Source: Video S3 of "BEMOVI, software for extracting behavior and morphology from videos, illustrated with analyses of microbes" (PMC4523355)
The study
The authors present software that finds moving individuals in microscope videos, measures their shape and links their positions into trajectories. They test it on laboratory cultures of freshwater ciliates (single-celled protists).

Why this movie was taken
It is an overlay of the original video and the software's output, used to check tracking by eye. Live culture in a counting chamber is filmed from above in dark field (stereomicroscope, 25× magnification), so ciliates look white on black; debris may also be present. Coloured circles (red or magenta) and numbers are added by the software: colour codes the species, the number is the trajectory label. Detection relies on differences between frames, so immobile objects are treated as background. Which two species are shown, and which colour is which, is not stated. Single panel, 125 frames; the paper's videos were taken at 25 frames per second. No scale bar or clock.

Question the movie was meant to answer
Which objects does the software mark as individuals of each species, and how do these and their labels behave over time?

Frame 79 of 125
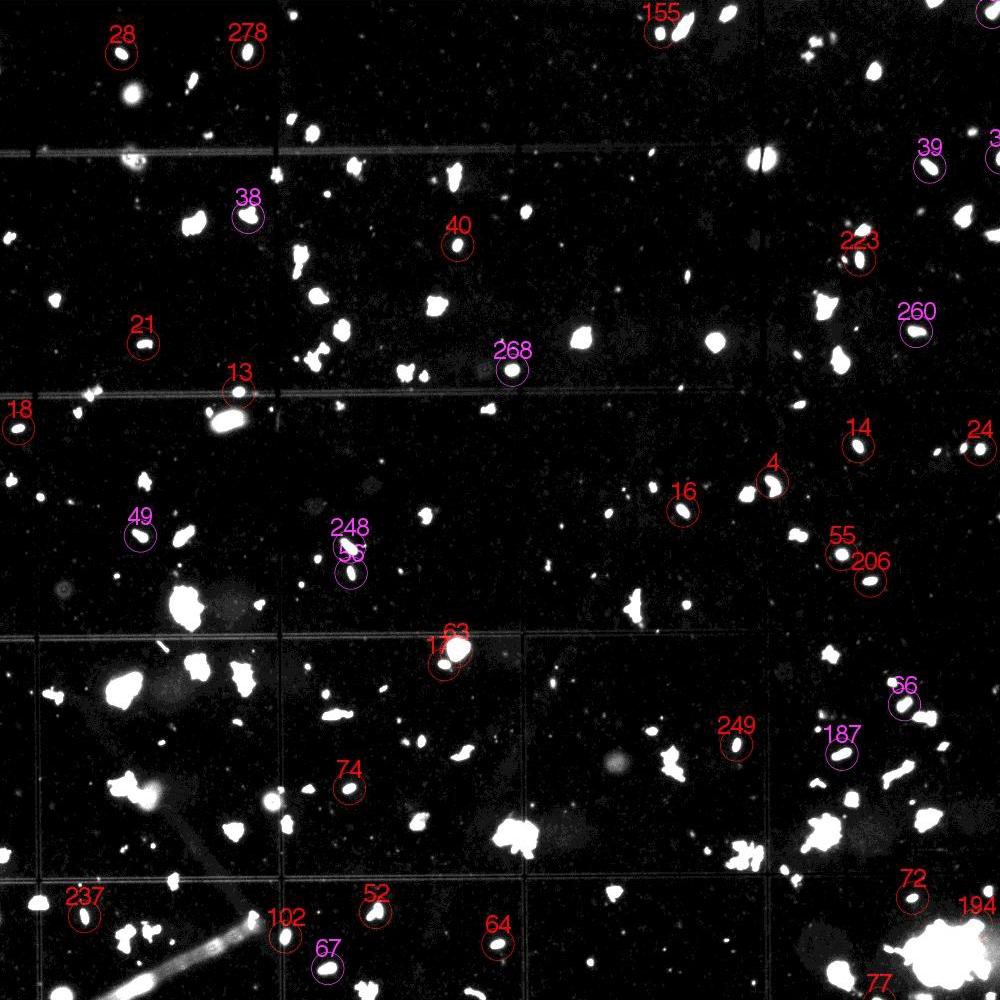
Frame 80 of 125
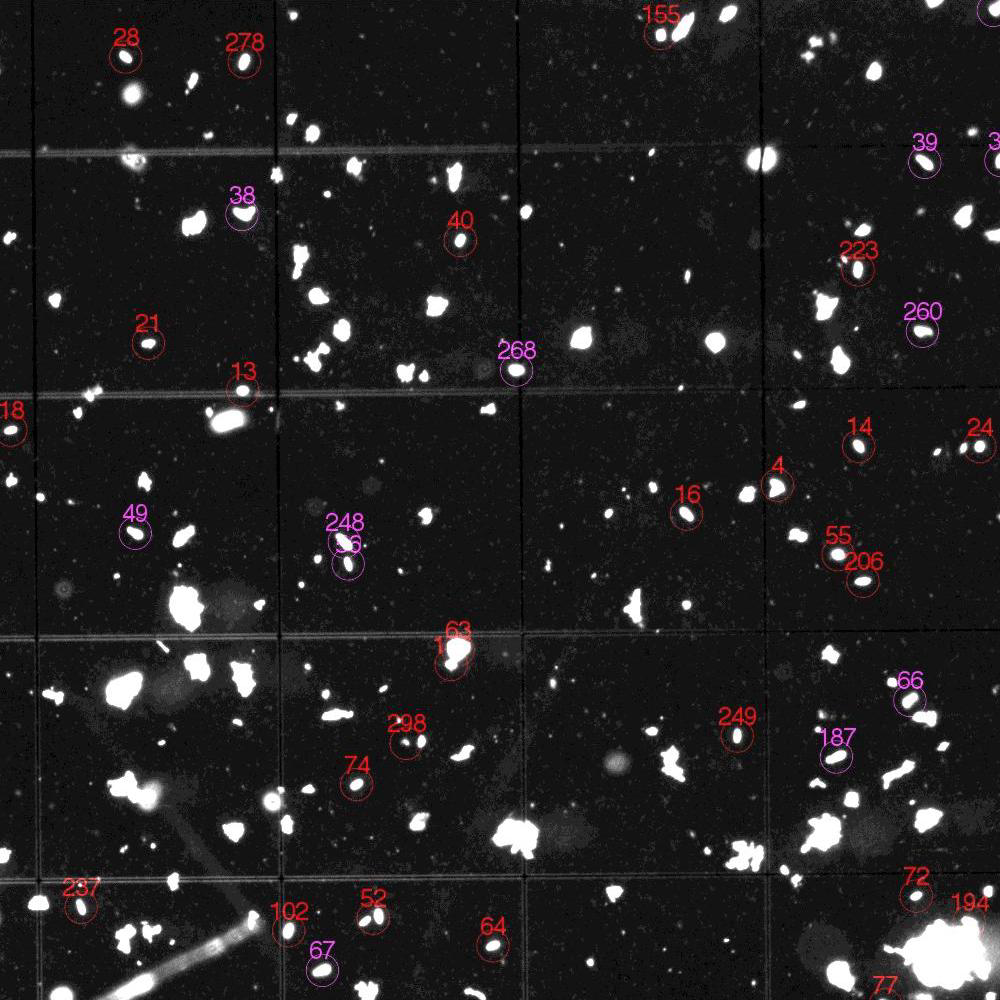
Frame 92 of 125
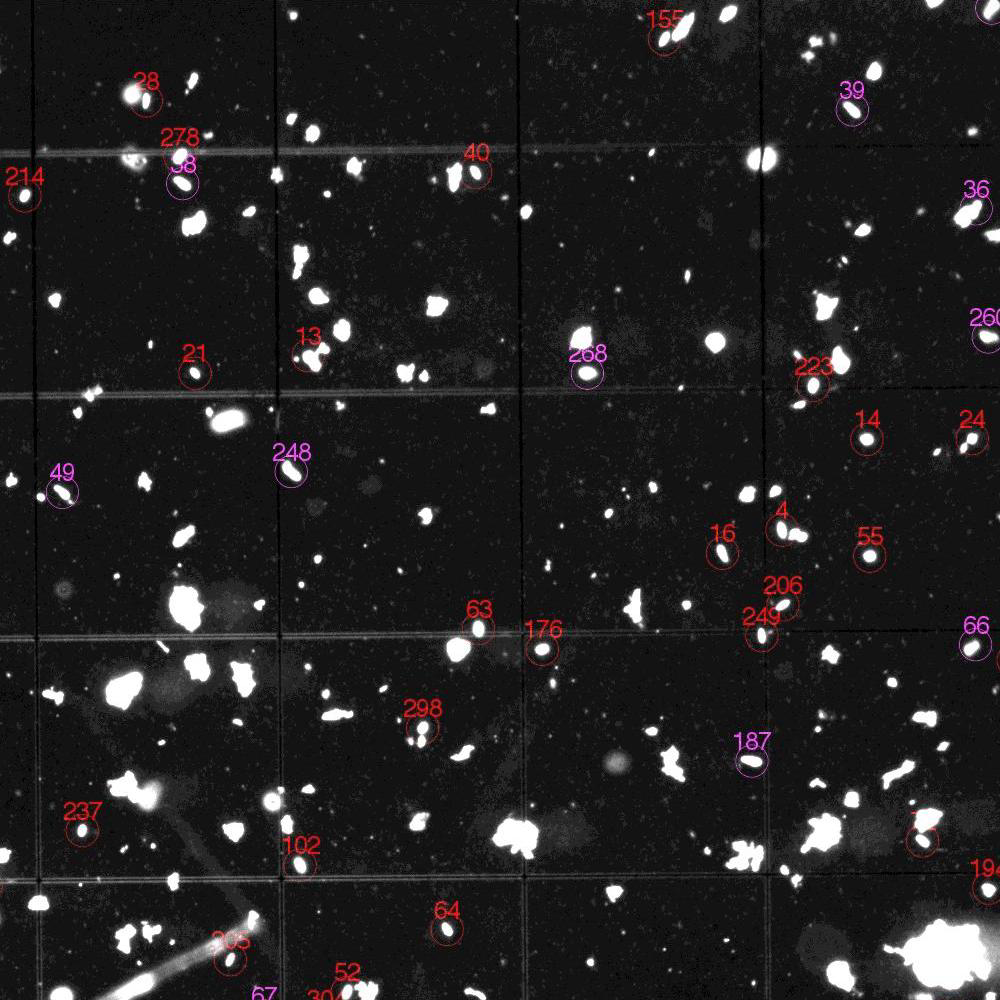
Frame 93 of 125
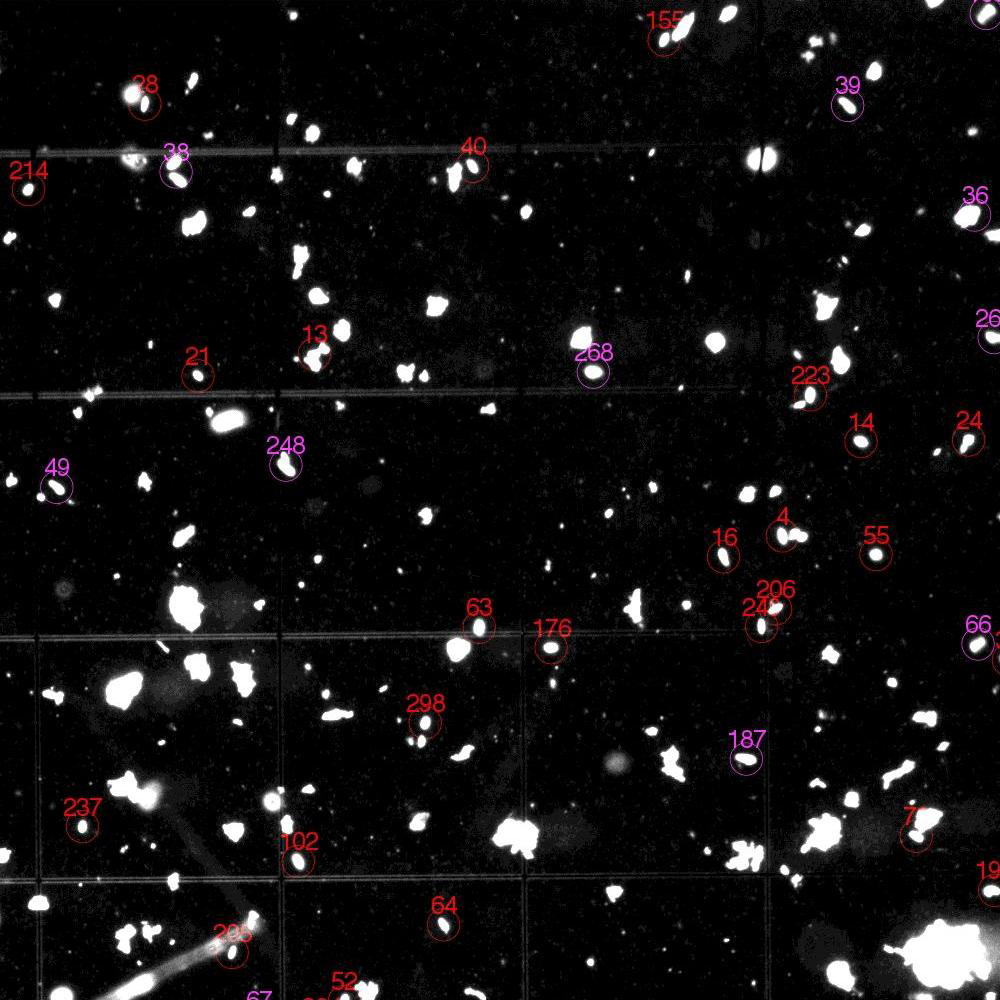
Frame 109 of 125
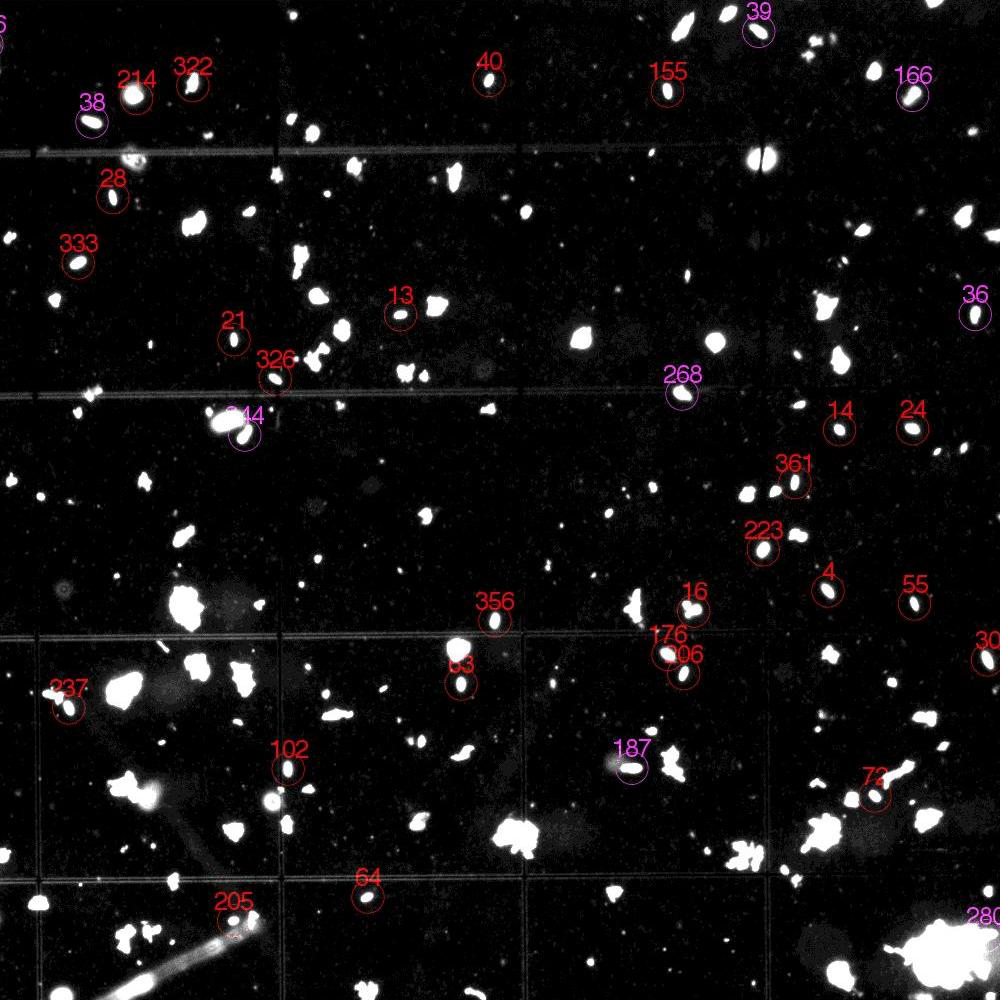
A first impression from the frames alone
Nearly stalled cell 14 darts back about one body length, then stalls again. Seen: 14 creeps from about frame 75 to 92 and looks round at 92. Between 92 and 96 it shifts roughly a body length opposite to its earlier drift, and by 100 it almost stops again. The step per frame exceeds this slow cell's own earlier cruising (frames 25-32). The notes recorded only the later stall. Inference: a brief reversal or escape-like jump fits, and so does a tilt that hides depth motion and then exposes it. Cell 223 was around two body lengths away and 14 moved toward its path, so flow from 223 is possible but avoidance is unlikely.

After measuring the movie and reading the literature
Slow ciliate's sudden dart is probably routine turning
One nearly stationary swimming cell darts about one and a half body lengths while its body swings round and then stalls again; 2 of 34 usable small-cell tracks in the film do this, and it is most likely the ordinary back-up-and-turn reaction of ciliates, though a tilted spiral path seen from above is not excluded.

The dart is real; its cause is not settled. Backward swimming could not be tested, because the end-on view at frame 91 loses which end is the front, and depth was not recorded. Repetition in an independent film could not be tested either: S1 and S2 are the same recording.

In unlabelled S1, cell 14 is one unbroken track. It slows abruptly at frames 73-74, creeps at 0.6-1.7 px per frame until 90, looks round at 91, then moves about 30 px by 98, peaking at 7.4, and falls to 0.5-0.9 at 99-106. Its heading flips by 155 degrees. The field does not shift, and no tracked cell comes within 32 px during the dart. The speed is ordinary: 38% of clean small-cell steps exceed 7. The slow state is what stands out. At 74-77 the cell is still elongated but hardly moves; 11 of 935 comparable steps by others are as slow. After that it foreshortens, and hidden depth motion may account for the rest.

In the dart, 4 of 4 qualifying steps run 29-40 degrees off the body axis, against 5 of 1,102 in other small cells, or 3 of 66 when their axis also turns fast. Slow-dart-slow occurs in 2 of 34 usable small tracks, cells 14 and 21. Clean reversals occur four times in 3 of those tracks; cell 28 at frame 71 looks like plain backing up. These fit the avoiding reaction, which in Paramecium is often spontaneous, backs up for 156 +/- 81 ms and turns the cell 114 +/- 66 degrees.

Three measurements go the other way. Cell 21's fastest steps are only 11-19 degrees off axis. Cell 14 was already 28-38 degrees off axis during slow cruising at 58-61. Its speed pulses every 15-25 frames, as many other cells' do, which suggests helical swimming; Tetrahymena is known to swim on helices. I therefore put the avoiding reaction at about 60% and a mainly geometric effect at about 33%. Flow from 223 is unlikely: it was about four body lengths away at onset and 14 moved towards it.

The source paper's text, six figures and supplement show no single-cell event of this kind. What remains new is only a slow lead-in in one cell, so the finding scores low.

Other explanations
1. Helical or steep swimming seen from above, hiding then exposing depth motion (about 33% as main cause). For: aspect falls from about 1.8 to 1.02 between 73 and 91; cell 14's speed peaks are 15-25 frames apart and other long small tracks often show intervals of 10-28 frames; it spends much of 80-115 strongly foreshortened. Against: at 74-77 it is still elongated (aspect 1.6-1.8) yet moves 0.6-1.1 px/frame; in others with aspect 1.4-1.8 only 11 of 935 steps are below 1.2 (5 tracks, 2 of the 11 being cell 28's reversals). This supports a real slowing at the start of the stall only, not through to 91. A three-dimensional model was not fitted.
2. Flow or contact from 223 (under 3%): cell 14 starts with 223 about 79 px away and moves towards it; a rough inverse-square estimate gives about 0.1 px/frame (inference).
3. Label swap or merging (under 1%): unbroken in S1; nearest tracked cell never under 32 px in the dart.
4. Stage jolt or bulk flow (under 1%): registration within 0.05 px.
5. Touching chamber floor, roof or invisible debris as trigger: untested, compatible with the best explanation.

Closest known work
Nearest: PMC9946239 (opened, passages): spontaneous avoiding reactions of freely swimming Paramecium, backward 156 +/- 81 ms, reorientation 114 +/- 66 degrees, about 0.2 Hz. Same: short reversal and body swing without obstacle. Different: species, and cell 14 was nearly stalled beforehand. That slow lead-in is all that is left as new.
PMC10206458 (opened, passages): Paramecium alternates helical runs with spontaneous reorientations, about 0.165 Hz. Here 4 clean events in 1,768 clean small-cell frames, about 0.06 per second, a rough figure.
PMC8531007 (opened, passages): Tetrahymena swims on right-handed helices, pitch 129 +/- 29 um; supports rival 1.
PMC3657412 (opened, passages): repellents make Tetrahymena reverse cilia and jerk, circle or spin; evoked, not spontaneous.
PMC8208649 (abstract only): review of the avoiding reaction.

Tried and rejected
Display change at 92/93, label swap, drift, cell 223 and visible debris as causes. "Unusually fast jump": peak speed is ordinary for the population. Three of six stall-then-burst hits lay beside debris (clean fraction 0-0.11) and were discarded. Cell 155 (track 41) is slow too, but stays within about 20 px of bright debris during its slow spell, so was not used. "Off-axis dart is the signature of the motif": rejected, since cell 21 lacks it. Colpidium search found nothing relevant.

